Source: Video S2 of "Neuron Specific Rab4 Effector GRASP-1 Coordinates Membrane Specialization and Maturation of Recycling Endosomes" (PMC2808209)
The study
The authors use cultured rat hippocampal neurons, with biochemistry, imaging and electrophysiology, to ask what GRASP-1 (GRIP-associated protein-1) does in endosomal trafficking. Rab4 is a small GTPase involved in recycling from endosomes back to the plasma membrane.

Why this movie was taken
It is part of the description of where GRASP-1 is in living neurons. The neurons are transfected with GFP-Rab4 and mRFP-GRASP-1, with no other treatment stated, and kept at 37°C. Left panel: GFP-Rab4 (grey). Middle: mRFP-GRASP-1 (grey). Right: merge, Rab4 green and GRASP-1 red, so overlap looks yellow. The two colours were taken alternately, nearly simultaneously, by TIRF microscopy (100× objective), which favours signal near the coverslip. One frame every 2 s for 3 min; the printed clock is min:s. Each time point appears to be stored twice in the file. No scale bar; the part of the neuron shown is not stated.

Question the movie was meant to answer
How are the GRASP-1 and Rab4 signals distributed relative to each other in living neurons, and how, if at all, do the labelled structures behave over time?

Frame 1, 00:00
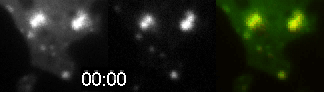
Rab4 and GRASP-1 share the same endosomes in this neuron at the start. Two large clusters and most of the smaller puncta, including one at the cell margin, carry both proteins. Rab4 is a molecular switch: in other work, its GTP-bound form sits on early endosomes, where it recruits effectors and helps sort internalised receptors back toward the plasma membrane, while its GDP-bound form is held soluble in the cytosol by GDI. Both pools appear here, since GFP-Rab4 fills the cytoplasm with a haze that outlines the cell and is concentrated on the endosomes. GRASP-1 has a much fainter haze, about 6% of the peak of the bright endosome at the tip of the narrower region against about a quarter for Rab4, and some of it could be bleed-through. Its detectable protein near the coverslip is therefore mostly on membranes, as expected if endosomes recruit or retain it.

The large clusters are irregular and much bigger than the puncta, so each is probably several packed vesicles or an enlarged sorting endosome; overexpression of both proteins could contribute to that size. The small puncta may be individual endosomes or transport carriers, and their GRASP-1 signal is weak relative to the clusters.

One frame shows only co-residence, not binding. The test now is whether the two proteins stay together when endosomes move, extend tubules, divide or fuse.

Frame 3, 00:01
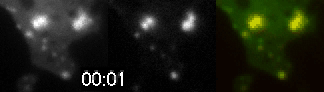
The large endosomal clusters stay near their places while the small Rab4 endosomes around them rearrange within one time step. Both clusters keep both proteins, but the left one is not rigidly held: it steps away from the margin by nearly a fifth of its width in Rab4, and a little less in GRASP-1, while the cell edge does not move. Packed membranes jostling in place would do this. Below the left cluster, one faint Rab4 punctum is gone and another has appeared just above its persistent neighbour. It could be the same carrier after a short microtubule-based run, or a different endosome entering the thin TIRF layer; one step cannot decide. The new punctum has little detectable GRASP-1, so small carriers may hold less of it, or too little to see.

The punctum near the cell margin gives the first, modest sign that the proteins travel together: its Rab4 and GRASP-1 signals both shift slightly toward the edge, opposite to the cluster beside it. Nothing clearly buds from or fuses with a cluster, so their role as sorting hubs remains a guess.

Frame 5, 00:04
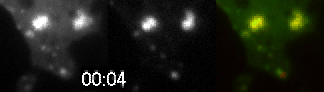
The endosome at the tip of the narrower region now shows its two proteins apart. Its Rab4 peak has jumped inward by about half the endosome's width, while GRASP-1 has stayed almost where it was, so the overlap splits into adjoining Rab4-rich and GRASP-1-rich spots. The large clusters, and the endosome at the margin beside the left cluster, still largely overlap, so a whole-field misalignment is unlikely. The tip endosome may have moved between the two alternating exposures, or Rab4 may mark a tubule or neighbouring vesicle beside a GRASP-1-rich domain. Early endosomes are known to sort Rab proteins and effectors into such domains. Shared movement, hinted at by the marginal endosome, therefore cannot be assumed for every endosome.

The left cluster brightens in both channels after its step, and its two GRASP-1 lobes are less distinct. Settling closer to the coverslip would explain this more simply than recruitment or fusion within 3 s.

Small Rab4 endosomes keep turning over: the punctum that had just appeared is gone, and a faint one, with little GRASP-1, is now visible nearer the margin. Whether these are the same carrier is unresolved.

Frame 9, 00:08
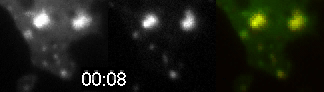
The tip endosome carries both proteins together again: Rab4 and GRASP-1 overlap by 00:06 and mostly still do at 00:08. Rab4 has come part of the way back while GRASP-1 has shifted inward to meet it. The split at 00:04 was therefore brief, which favours movement between the alternating exposures, or a short-lived neighbouring vesicle, over the stable separate domains I raised earlier. The marginal endosome beside the left cluster keeps its place and both proteins throughout.

A small endosome in the narrower part of the cell fades in both channels at 00:06, then returns as an elongated structure holding both proteins. It may be a tubule, a carrier smeared by movement during exposure, or two adjacent vesicles. Either way, GRASP-1 can accompany Rab4 on small, changing membranes, although the signal is weak.

The left cluster stays near its place, but a faint Rab4 extension now reaches from its upper side toward the margin, with no detectable GRASP-1. Sorting endosomes are known to form recycling tubules, and this could be one, but a vesicle passing alongside would look the same. No detachment is seen.

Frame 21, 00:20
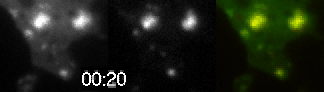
The marginal endosome is dynamic but remains in place and keeps both proteins, suggesting a tethered compartment that exchanges or reshapes membrane. At 00:10 a faint Rab4 punctum lies just up the margin from it. By 00:12 the endosome is stretched in that direction, then it rounds up, broadens again around 00:18 and is compact at 00:20. A vesicle docking or fusing, or a tubule extending and retracting, would fit; 2 s sampling cannot separate them. GRASP-1 briefly shows a second weak lobe at 00:14 that Rab4 does not match clearly, then the two overlap again.

The Rab4 extension from the left cluster is gone by 00:10, so it was a transient tubule or a passing vesicle. Both large clusters stay anchored and double-labelled, and faint material carrying both proteins appears above the left one by 00:18.

Most small endosomes in the narrower region fade in Rab4, and their GRASP-1 weakens too, while the brighter one at its tip persists. Departure from the TIRF layer probably explains this, though bleaching may contribute.

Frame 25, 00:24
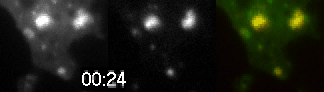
The large sorting compartments reshape without coming apart, and Rab4 and GRASP-1 follow the changes together. The left cluster rounds up slightly and shifts a little away from the margin in both channels, while the right cluster's upper lobe becomes more pronounced, most clearly in GRASP-1. Packed vesicles jostling, or one flexible membrane reshaping, would fit. The endosome at the tip of the narrower region also moves slightly inward with both proteins, modest support for shared movement.

The marginal endosome stretches inward by 00:22 and is a broad oval at 00:24, with GRASP-1 stronger on its margin side and Rab4 extending further inward. Unlike the tip endosome's split at 00:04, a single Rab4 exposure here covers both ends while GRASP-1 favours one. Movement between exposures does not easily explain that, so a short-lived domain or a neighbouring vesicle fits better.

Small endosomes differ: one punctum in the narrower region keeps both proteins, a GRASP-1 spot with little matching Rab4 fades by 00:22, and Rab4 puncta with little GRASP-1 appear beyond the clusters at 00:24. Overlap is therefore extensive but incomplete.

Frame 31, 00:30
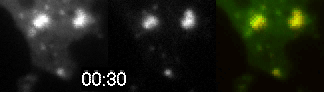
The marginal endosome leaves its usual shape and position and draws up to the left sorting cluster, perhaps to dock. Its Rab4 stretches along the margin at 00:26, with GRASP-1 concentrated at the outer end. By 00:28 the GRASP-1 is faint and spread out, and by 00:30 the Rab4 is compact, further inward and touching the cluster, with only a weak GRASP-1 streak beside it. I called this endosome tethered; that hold now looks loose at best. The left cluster's Rab4 elongates toward it, but contact at this resolution is not proof of fusion or a membrane bridge.

GRASP-1 fades much more than Rab4 here, so GRASP-1-rich membrane may have separated or risen out of the TIRF layer; dissociation from the membrane is also possible.

A Rab4 punctum with little GRASP-1 appears near the right cluster at 00:28, and one lies further from it at 00:30, possibly the same carrier moving. The tip endosome keeps both proteins, as does faint material above the left cluster.

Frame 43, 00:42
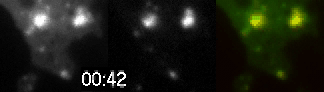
The marginal endosome re-extends toward the cell edge instead of merging into the left sorting cluster. Its Rab4 stretches outward from about 00:34, and by 00:42 a thin Rab4 strand runs from the cluster to the margin, with a distinct GRASP-1 spot at its outer end. A tubule between cluster and endosome, with GRASP-1 concentrated at the far end, would fit; a row of vesicles would look the same. The returning GRASP-1 makes its earlier fading more likely a brief departure from the TIRF layer than lasting loss from the membrane.

In the narrower region, a small endosome carrying both proteins moves toward the tip endosome from about 00:32, covers a little more than the tip endosome's width by 00:40, and stops short of it with a clear gap. It then fades in both channels by 00:42. Meanwhile the tip endosome shifts outward and elongates in both channels. This is the clearest shared movement so far. No contact between the two is seen, so the small endosome more probably left focus than fused.

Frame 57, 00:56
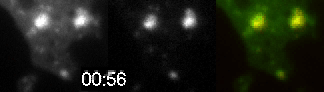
The marginal endosome keeps reshaping beside the left sorting cluster without merging into it. Its Rab4 strand shortens against the cluster by 00:44, swings to lie more directly across to the margin at 00:48, tilts the other way at 00:50, gathers into a blob by 00:54 and slants outward again at 00:56. The inner end stays near the cluster while the outer end sweeps, which favours a flexible tubule or a loosely held vesicle chain over a free carrier. GRASP-1 nearly vanishes at 00:44, returns as a weak spot by 00:48–00:50, then fades again, so its loss is repeatedly reversible. Movement in and out of the TIRF layer is the simplest reason, though cycling on and off the membrane is possible.

The small endosome that faded near the tip at 00:42 probably did not fuse: from 00:46 a faint punctum with both proteins sits at almost the same place and stays. The tip endosome's Rab4 again lies briefly inward of its GRASP-1 at 00:52 and rejoins it by 00:54.

Between the clusters, a Rab4 punctum with little GRASP-1 appears at 00:46 and lies farther down by 00:48. One near 00:54 could be the same carrier. The small endosome below the left cluster keeps both proteins until 00:54, then becomes dimmer and more diffuse. The large clusters remain in place and double-labelled.

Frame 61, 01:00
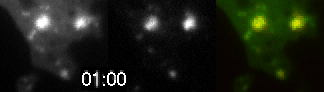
The marginal endosome stays linked to, or lies against, the left sorting cluster, and GRASP-1 again marks its outer end. Rab4 forms a continuous band from cluster to margin at 00:58, with a GRASP-1 spot at the tip. By 01:00 the Rab4 is a thinner strand, brightest near its outer end, and the GRASP-1 is dimmer. The repeated return of GRASP-1 to the far end supports a tubule with a GRASP-1-richer tip, though a vesicle chain is still possible.

Rab4 also occupies membranes with little detectable GRASP-1: a faint arm on the outer side of the right cluster, clearest at 00:58, and a short rod near the margin above the left cluster that reorients by 01:00. These could be recycling tubules or carriers, but neither is seen to detach.

The right cluster's upper lobe shrinks in both channels, as expected if the proteins share that membrane. The small endosome below the left cluster sharpens at 00:58 with both proteins, so its earlier dimming was not a loss.

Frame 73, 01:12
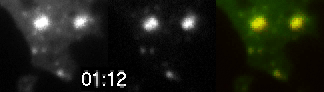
The marginal endosome leaves the left sorting cluster and travels along the cell edge toward the narrower region, carrying Rab4 and GRASP-1 together. Its Rab4 strand still reaches toward the cluster at 01:02, thins as the outer end condenses into a double-labelled spot at 01:04, and no longer visibly connects the two by 01:12. From 01:04 to 01:12 that spot moves steadily one way in both channels, by almost one cluster width in 8 s, replacing the earlier swinging, and ends beside the small endosome below the cluster. This is the clearest co-transport so far. Scission of a GRASP-1-rich tubule tip, then motor-driven transport, would fit, but so would a docked vesicle letting go; the thinning strand does not decide. The two neighbouring endosomes remain separate, with no sign of fusion.

The tip endosome shifts inward and grows a short outer tail in both channels, so the proteins share that reshaping too. The right cluster's Rab4 arm, still with little GRASP-1, hooks at its end around 01:02–01:06 and then shortens to a stub by 01:12 without a visible carrier, suggesting retraction or partial loss from focus.

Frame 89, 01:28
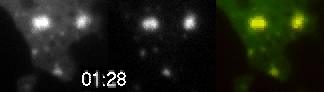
The double-labelled endosome that ran along the margin has stopped: it stays at the cell edge with both proteins through 01:28, suggesting it has been captured at a new site or has lost motor engagement. It does not fuse with its neighbour, which drifts away toward the cell interior from about 01:18, keeping both proteins at low levels.

That neighbour meets a Rab4 punctum with little GRASP-1, which is clear beside it by 01:16. The two form one elongated structure at 01:24 and a single faint spot by 01:26–01:28. Fusion or a retracting tubule would fit, but so would one vesicle leaving the TIRF layer.

Another GRASP-1-poor Rab4 structure, between the clusters, wanders and stretches without steady direction, becoming compact at 01:28.

The left cluster widens and the right regains its upper lobe, both in both channels. The right cluster's Rab4 arm lengthens slightly again at 01:14–01:16, so its earlier shortening was not a lasting loss; it then shrinks. The tip endosome's outer tail withdraws or leaves focus by 01:28.

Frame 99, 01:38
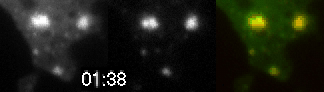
The endosome that travelled along the margin stays parked at its new site through 01:38, becoming rounder while Rab4 and GRASP-1 remain together. About 25 s without another run supports capture, or at least a lasting pause. Its fainter neighbour dims around 01:32–01:34 and is visible again in Rab4 at 01:36 with weak GRASP-1, so small movements in depth probably explain part of its flicker. It remains a single spot, which fits the proposed merger but does not establish it.

Small Rab4 membranes turn over faster. The compact, GRASP-1-poor punctum between the clusters becomes diffuse by 01:32 and is lost by 01:34. A second one nearer the left cluster carries weak GRASP-1, stretches at 01:34 and then fades, so not every small carrier here lacks it. By 01:38 faint puncta lie nearer the right cluster and just below the left one; their identities cannot be followed across 2 s gaps.

Both large clusters keep their places and both proteins. The left one's two GRASP-1 lobes are more distinct at 01:38. The right one becomes rounder and has lost about a quarter of its early Rab4 signal and a fifth of its GRASP-1, while the tip endosome has not dimmed. Withdrawal from the coverslip or loss of membrane therefore fits better than bleaching.

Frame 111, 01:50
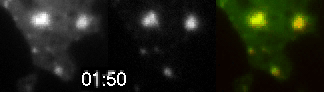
The left sorting cluster remodels in place: its two GRASP-1 lobes blur together from 01:40, then the side facing the right cluster pushes out, away from the narrower region, making a peaked outline by 01:48–01:50. Rab4 becomes more compact and shifts the same way but shows a less distinct peak, although its signal there is close to the display ceiling. Both proteins therefore follow the remodelling, perhaps as a packed vesicle slides over its neighbours or a short tubule is drawn out by a motor. Nothing detaches.

The parked endosome stays double-labelled at the margin, now for nearly 40 s, so lasting capture looks more likely than a brief stall. Its fainter neighbour brightens in both channels around 01:46–01:48, and its Rab4 stretches toward the cell interior while GRASP-1 stays more compact. The two neither approach nor fuse.

A bright Rab4 structure with little GRASP-1 moves in along the margin beyond the left cluster from 01:40 and is prominent by 01:48, having come from beyond the edge of view. The tip endosome holds position with both proteins.

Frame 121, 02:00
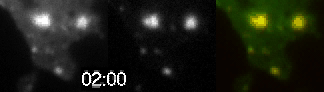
The left sorting cluster takes back its protrusion, so the membrane pushed out by 01:50 relaxes rather than leaving as a carrier. The GRASP-1 peak shortens by 01:52 and the cluster stays broad and blunt, while Rab4 extends on the same side, toward the right cluster. A packed vesicle settling back or a short tubule losing its pull would fit, and Rab4 and GRASP-1 again share the remodelling.

The faint neighbour of the parked endosome repeatedly stretches toward the cell interior in both channels, at 01:52 and again at 01:56–01:58, then shortens. Rab4 is often strongest toward the inner end and GRASP-1 nearer the parked endosome, and at 01:54 a thin Rab4 streak runs on toward the tip endosome. A flexible tubule with unevenly spread proteins or a paired vesicle is likely. The parked endosome does not move and keeps both proteins.

By 02:00 a punctum between the clusters carries Rab4 and weak GRASP-1. The bright Rab4 structure at the margin shows clear GRASP-1 at 01:54, then draws back to the edge of view by 02:00 rather than simply fading. A GRASP-1 spot with weaker Rab4 appears further inward by 01:56 and shifts along the margin after it.

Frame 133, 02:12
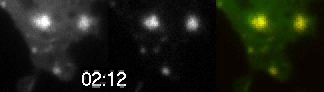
A small carrier holding both Rab4 and GRASP-1 runs from between the clusters toward the rod beside the parked endosome. It sits between the clusters until about 02:06, passes under the left cluster's inner side at 02:10, and by 02:12 has covered about one cluster width in 6 s, with GRASP-1 nearly as strong as on the rod. This is a second clear case of co-transport, as expected for a motor-driven endosome. At 02:10 a faint Rab4 strand seems to join it to the left cluster and at 02:12 it is a detached streak, but since the carrier can be followed from between the clusters, passing by explains this better than a tubule breaking off.

The small endosome beside the parked one changes from a faint spot into a slanted rod, and both proteins follow. It elongates sideways at 02:04–02:06, with GRASP-1 showing two weak lobes, then tilts so that one end points toward the right cluster from 02:08. At 02:12 Rab4 still marks the rod, while GRASP-1 is mostly at the end nearer the parked endosome. A tubule or two vesicles shifting side by side would fit. The parked endosome itself stays put and double-labelled.

Both large clusters stay near their places, the left becoming more compact in Rab4. A Rab4 structure brightens at the far margin with faint GRASP-1.

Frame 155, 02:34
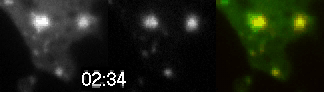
The travelling carrier reaches the rod's place beside the parked endosome, and both proteins arrive with it. The rod first shortens into a double-labelled punctum by 02:16–02:18, with the carrier lying just to its inner side from 02:14. By 02:26 the two form one elongated structure with both proteins, still present at 02:34. This favours paired vesicles for the present rod, though fusion or a tubule remains possible.

The left sorting cluster gains a Rab4-rich flank that lacks matching GRASP-1. The proteins largely overlap there until 02:22. Rab4 then extends on the margin-facing side, slightly by 02:26 and strongly by 02:30–02:34, while GRASP-1 stays in place. A GRASP-1-poor Rab4 carrier may have docked, or a Rab4-rich domain may be growing. The right cluster shows no such split, so channel misalignment is unlikely. On the opposite side, facing the cell interior, a small bump carrying both proteins is drawn out at 02:32–02:34 into a faint strand, perhaps a tubule beginning to form.

The parked endosome stays at the margin, and the tip endosome moves slightly outward with both proteins.

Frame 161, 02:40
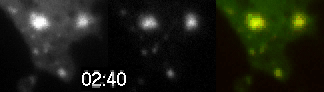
The left sorting cluster's inner strand gives way to a separate endosome, the best budding candidate so far. By 02:36 a spot with both proteins lies beyond the cluster edge where the strand ended, and by 02:38 a clear GRASP-1 gap separates the two; it then stays put. Scission of a tubule carrying Rab4 and GRASP-1 would fit, although a vesicle sliding off the cluster would look the same.

Another compartment also moves with both proteins. The Rab4 structure at the far margin, seen at the edge of view with little GRASP-1 at 02:34, comes along the cell edge toward this cluster by 02:36 as a double-labelled endosome. It pauses at 02:38, then by 02:40 has shifted part of the way back, elongated and dimmer. A motor-driven run followed by a reversal would fit, as would a tethered endosome being pulled back. It never reaches the cluster.

The cluster's Rab4-rich flank is not stable: overlap largely recovers at 02:36, the flank stands out again at 02:38, and by 02:40 GRASP-1 has spread into most of it. This weakens my idea of a growing Rab4-rich domain and favours jostling vesicles or movement between exposures.

The rod beside the parked endosome lengthens, then shortens by 02:40, while the tip endosome steps outward by 02:36 and holds there; both keep both proteins.

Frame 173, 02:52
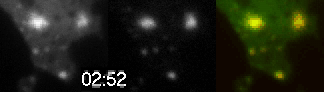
The rod beside the parked endosome comes apart, and both resulting endosomes carry Rab4 and GRASP-1. The rod lengthens toward the right cluster at 02:42, swings sideways across the narrower region at 02:44, and by 02:46 one spot remains beside the parked endosome while a fainter one lies near the opposite cell edge. The two stay apart through 02:52. The part that leaves was the inner end, where the carrier had arrived at about 02:14, so a vesicle that visited for some 30 s and moved on is the simplest reading. In other cells, recycling vesicles pass cargo during brief kiss-and-run contacts with sorting endosomes (PMC9359993), but no cargo is marked here, and fission of a tubule remains possible. Either way, GRASP-1 stays with Rab4 on small departing membranes, although its signal there is weak.

The endosome at the far margin continues its retreat away from the left cluster with both proteins, Rab4 slightly ahead as expected if it moves between the two exposures, and reaches the edge of view by about 02:44. Its return was a sustained reversal. The endosome that separated from the left cluster stays apart, faint but double-labelled. The cluster's Rab4-rich flank softens without a visible carrier leaving. The parked endosome holds its site, and the tip endosome shifts slightly outward, still double-labelled.

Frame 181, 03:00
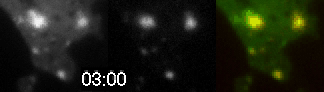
The left sorting cluster again puts out a Rab4-rich lobe with little matching GRASP-1. It appears by 02:54 on the margin-facing side, away from the narrower region, and persists to 03:00 while GRASP-1 keeps its compact outline and dims. Four successive time points make a Rab4-rich subdomain or docked carrier more likely than movement between exposures, partly reviving the idea I weakened at 02:40. Between this cluster and the margin, a Rab4 arm at 02:54 becomes two spots by 02:56 and fainter material by 02:58, with at most weak GRASP-1. Tubule scission or passing vesicles would fit.

The endosome that parted toward the opposite cell edge fades by 03:00, and a GRASP-1-poor Rab4 punctum appears nearer the right cluster; their identity is unresolved. The endosome that separated from the left cluster remains distinct, with both proteins. The parked endosome holds its site, and the tip endosome shifts slightly with both proteins.

Over three minutes, GRASP-1 and Rab4 extensively share large and moving endosomes, but overlap is incomplete, especially on small, short-lived Rab4 membranes. The right cluster has lost over 40% of its signal in both channels while the tip endosome has not dimmed, so it has probably withdrawn from the coverslip or lost membrane. This is consistent with GRASP-1 acting on Rab4 endosomes without testing its function.

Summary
Rab4 marks early endosomes that return internalised cargo to the plasma membrane. In this neuron, Rab4 has both a strong cytosolic haze and an endosomal pool, whereas detectable GRASP-1 is mostly endosomal, with only a faint haze. Two large clusters, probably enlarged sorting endosomes or packed vesicles, stayed near their places and double-labelled for three minutes while jostling and changing shape. The right one lost over 40% of its signal in both channels, unlike the steady tip endosome, so it probably withdrew from the coverslip or lost membrane. Smaller endosomes behaved differently. The marginal endosome reshaped beside the nearer cluster (00:24–01:00), connected to it at times by a Rab4 strand, then moved along the cell edge with both proteins (01:04–01:12) and parked to the end. A double-labelled carrier ran from between the clusters to the rod beside the parked endosome (02:06–02:14), and the rod separated into two double-labelled spots about 30 s later (02:42–02:46), probably as that visitor left. A strand on the nearer cluster gave way to a separate double-labelled spot (02:32–02:38). Another double-labelled endosome approached along the margin and reversed (02:36–02:44). The endosome at the tip of the narrower region moved with both proteins, apart from a brief split (00:04). Some Rab4 puncta with little GRASP-1 came and went within seconds. Cargo was not labelled, so recycling itself was not seen.

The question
GRASP-1 and Rab4 share many of the same endosomes, but not all. The movie answers the distribution question clearly for this one field. Both proteins mark the large clusters and tip endosome throughout (00:00, 01:12, 02:00, 03:00). Overlap is incomplete: some Rab4 membranes between the clusters are poor in GRASP-1 (00:46–01:32), and Rab4-rich extensions form on both clusters (right 00:50–01:16, left 02:54–03:00). Behaviour is answered partly. Large compartments stay near their places and remodel, while smaller ones move, pause and reverse with both proteins (01:04–01:12, 02:06–02:14, 02:36–02:44). Fusion and fission are unresolved at 2 s sampling. Co-residence does not show binding or function, and overexpression may enlarge endosomes or increase overlap.

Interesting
1. GRASP-1 repeatedly marks the outer end of the marginal endosome's Rab4 strand (00:42, 00:58), and a double-labelled spot then leaves (01:04–01:12). A second strand, carrying both proteins, is followed by a separate spot (02:32–02:38). GRASP-1 could enter tubules before scission. Confidence is low to moderate, since a vesicle chain would look alike. Faster, simultaneous two-colour super-resolution imaging or correlative electron microscopy could decide.

2. Rab4 forms GRASP-1-poor domains or carriers, notably the right cluster's arm (00:50–01:16) and the left cluster's lobe (02:54–03:00). Recycling membrane may shed GRASP-1, or another vesicle may dock. I am fairly sure of the uneven labelling, but not its cause, and weak GRASP-1 may escape detection. Endogenously tagged proteins with labelled transferrin or AMPA receptors, plus Rab11, would test identity and order.

3. The marginal endosome stops abruptly and stays parked from about 01:12 to 03:00, while its neighbour receives a carrier for about 30 s (02:14–02:46). The arrest is clear; capture by actin, a microtubule end or a membrane tether is a guess, as is any transfer between neighbour and visitor. In other cells, recycling vesicles exchange cargo by kiss-and-run (PMC9359993). Labelling the cytoskeleton, acutely disrupting actin or microtubules, and imaging a pH-sensitive receptor to detect exocytosis could test it.

